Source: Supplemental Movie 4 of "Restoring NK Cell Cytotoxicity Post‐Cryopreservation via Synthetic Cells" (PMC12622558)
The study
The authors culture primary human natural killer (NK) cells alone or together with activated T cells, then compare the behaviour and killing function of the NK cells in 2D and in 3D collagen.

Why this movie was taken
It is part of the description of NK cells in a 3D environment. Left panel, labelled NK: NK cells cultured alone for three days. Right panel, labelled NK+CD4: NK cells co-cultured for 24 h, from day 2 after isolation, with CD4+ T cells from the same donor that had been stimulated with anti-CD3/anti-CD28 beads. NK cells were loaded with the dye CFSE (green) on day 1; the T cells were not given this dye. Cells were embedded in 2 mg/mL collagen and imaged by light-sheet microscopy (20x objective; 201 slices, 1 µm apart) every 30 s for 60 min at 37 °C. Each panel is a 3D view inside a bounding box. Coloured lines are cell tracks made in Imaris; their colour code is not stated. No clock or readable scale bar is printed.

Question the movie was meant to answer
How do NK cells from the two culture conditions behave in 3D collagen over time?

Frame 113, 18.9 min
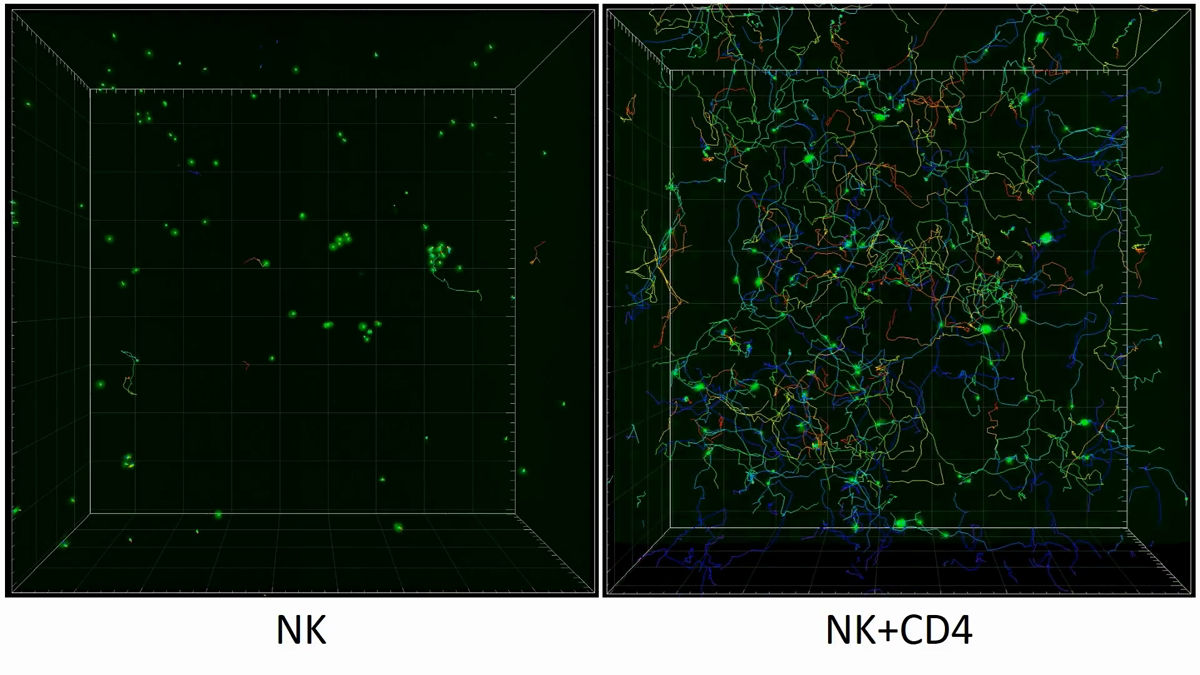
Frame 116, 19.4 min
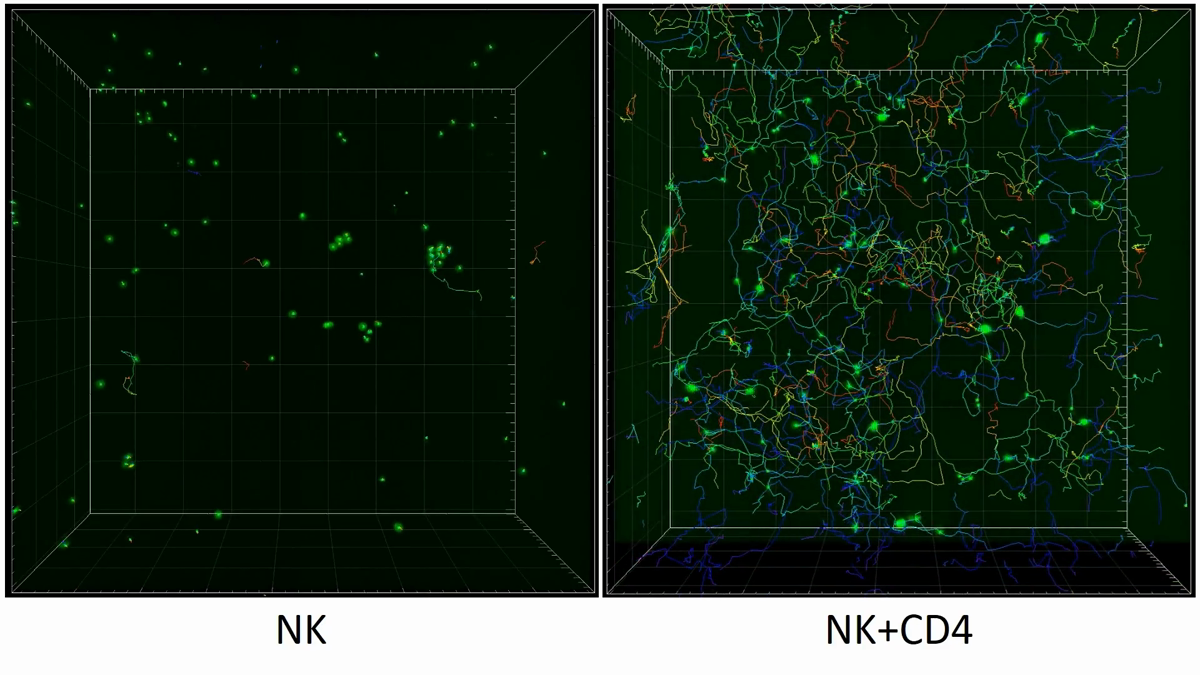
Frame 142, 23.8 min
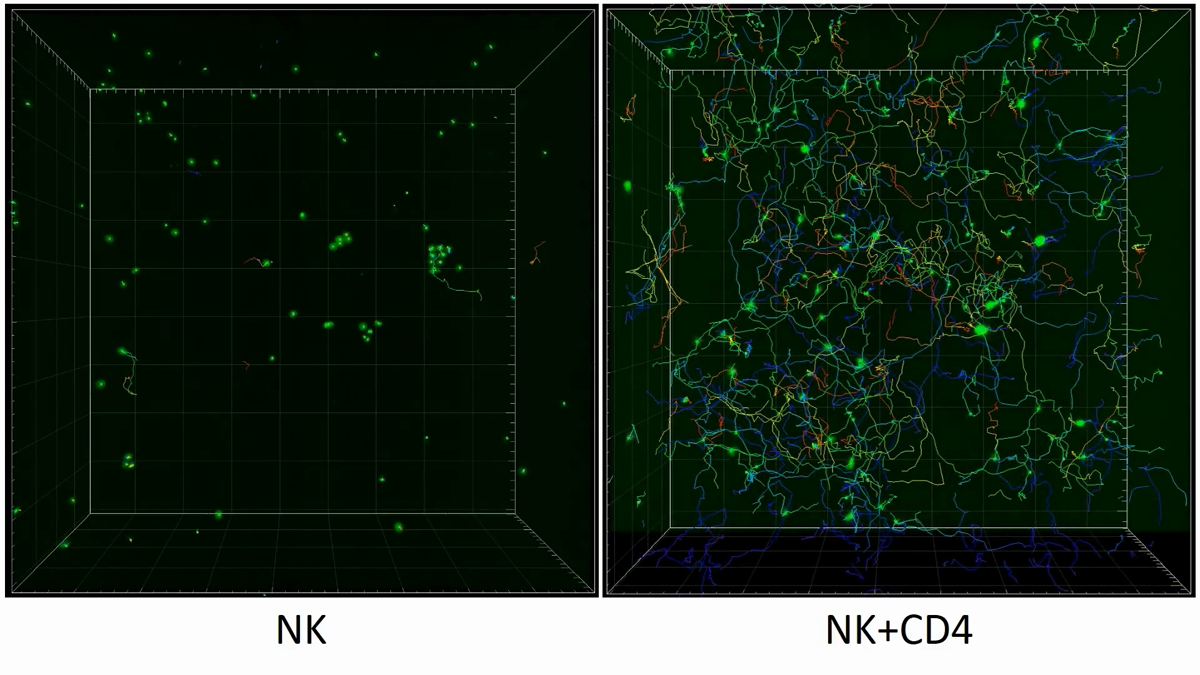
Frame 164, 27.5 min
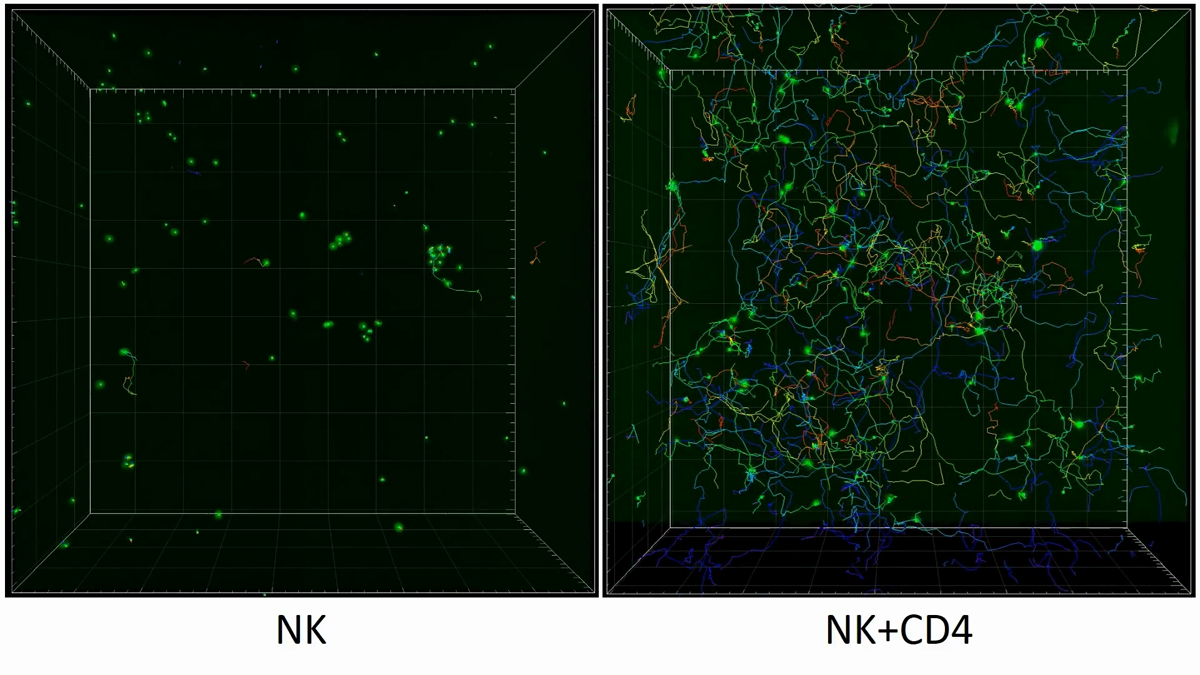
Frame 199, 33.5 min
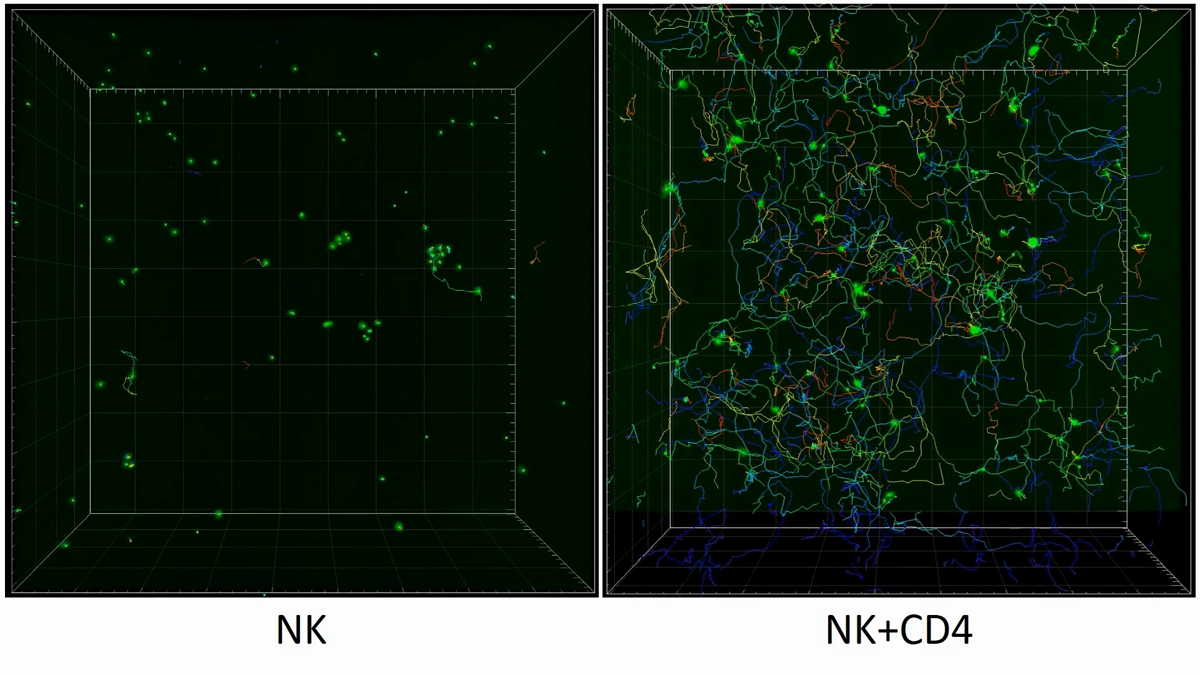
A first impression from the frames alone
One co-cultured NK cell stays mobile but loops within a few body widths for about 17 min. Seen: the NK cell that approaches the central body lies within a patch roughly three to four body widths across from about 19 to 36 min. It comes close to the body, leaves at about 28 min, then returns to the same patch. A tightly tangled track fills that patch, while many other crawlers leave long open tracks. Inference: this NK cell has switched from exploring to local search, repolarising repeatedly without arresting. An unlabelled T cell, a carried-over activating bead, a short-range chemokine source or a collagen pocket could hold it there. The notes describe its turns and near-contact but not this confinement, which is a third behaviour besides roaming and anchoring.

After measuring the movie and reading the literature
Tangled track is several passing NK cells overlaid
A large immune cell makes one ordinary loop and moves on, and the dense tangle that looked like its trapped path is mostly the overlaid tracks of several smaller cells.

What could not be tested comes first: the movie is a flat rendering, so depth is lost, and T cells, beads and collagen are invisible. Neither confinement in 3D nor any cause can be shown.

The first reader saw a large green NK cell in the co-culture panel stay near an anchored body for about 17 minutes and took the dense tangle of drawn track there as its path, reading it as a switch from exploring to local search.

The stay is real for this one cell. Between frames 116 and 214 it kept crawling, 141 px of path for 39 px net, inside roughly 43 by 39 px, or three to five body widths. It passed within about 15 px of the anchored body's centre around 28 minutes and moved away.

The tangle is mostly other cells. In its dense centre 113 of 128 detections lie away from the large cell, up to four other cells are there at once, and some come before the reader's window. The large cell does cross the tangle, for 12 time points. Its own route is one broad loop, crossing itself once, then an exit up and to the right. The reader's own refutation condition, that the knot is several cells, is met, although by overlaid tracks rather than a proven tracking error.

The loop is unremarkable. When each track is allowed its tightest window, 22 of 85 speed-matched tracks are as compact. Among all windows 27% are as un-straight and 47% turn as sharply, though only 11% have as small a radius. Random walks are as compact in 14% of runs. No special state is needed, but a weak local cue is not excluded.

I asked whether the crowding hides something better, NK cells gathering at an unseen partner. The patch goes from empty to about three moving cells and a few stay long. But randomly rotated and displaced tracks give a patch at least as crowded in 81.5% of runs.

The source paper pools velocity, turning angle and MSD; Fig 3a draws 30 boosted tracks including small loops and a dense centre. It does not single out this behaviour. Confined tracks and switching between arrest, random and directed movement are described for human NK cells in collagen (PMC6650390) and in microwells after IL-2 (PMC3945532). The other movies opened lack tracked NK cells, and the NK-only panel has no track fast enough to compare.

Verdict: a real but ordinary turn by one cell, with a knot drawn mostly by others. Low interest.

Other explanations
1. Switch to local search by this cell, held by an unseen T cell, bead, chemokine source or collagen pocket (about 8%). For: about 16 min in a small patch, a near pass of the anchored body, Rg in the lowest 11% of windows. Against: one loop, ordinary turning, 22 of 85 tracks as compact, random walks do the same in 14-34%. T cells, beads and collagen are not visible, so the cause cannot be tested.
2. Several NK cells drawn to a shared cue (about 4%). For: the patch holds no moving cells at first, then about 3 for most of time points 32-80; its box is 5th of 357 overlapping boxes, and a nearby box ranked 1st (4.1) until the slow anchored body was removed; two or three members stay 26-34 points, at or above the 90th percentile of 24.9. Against: without the anchored body it is not the top box, and the null crowds as much in 81.5% of runs. That null tests the densest patch anywhere and inherits linking errors, so it is not a sharp test.
3. Tracking error joining cells into one false tangle: the attribution of the knot to one cell is wrong; whether Imaris itself swapped identities cannot be told.
4. Drift or splice artefact making the loop: unlikely; anchored body shifts about 11 px, frames in order.
5. A long path in depth seen end-on: not excluded; it would weaken confinement further.

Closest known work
Nearest: PMC6650390 (opened): 411 human NK cells in 3D collagen microwells; confinement index per track, some cells confined to a small volume, most alternating between arrest, random and directed movement. Same: NK cells in collagen, confined and switching single cells. Differs: no T-cell co-culture, no light-sheet. What is left as new: nothing shown here beyond one example after co-culture.
PMC3945532 (opened): resting and IL-2-activated NK cells in microwells, arrest, random and directed modes, more frequent low/high motility switching after IL-2. Differs: not collagen.
PMC7568558 (opened): NK cells in collagen, motile fraction, speed, persistence. Differs: cryopreservation, no confinement analysis in the passages read.
PMC7237209 (abstract only): zebrafish T cells, undirected random walks, speed coupled to persistence.

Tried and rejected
First seeded track jumped to the anchored body at frame 174; redone with that region masked and manual seeds at six time points. Local crowding tested as multi-cell attraction: not an outlier once the anchored body is removed. Visual jumps near frames 112-116 and 245-250 checked for out-of-order frames: none. A round bright object near (1018,322) around frame 250 was not pursued. Drawn-pixel attribution proved weakly discriminating. NK-only comparison gave no speed-matched tracks. Linking is automatic in projection, so small-cell identities at crossings are unreliable and the 13 fragments are not 13 cells; that several cells make the knot rests on up to 4 being visible at once.

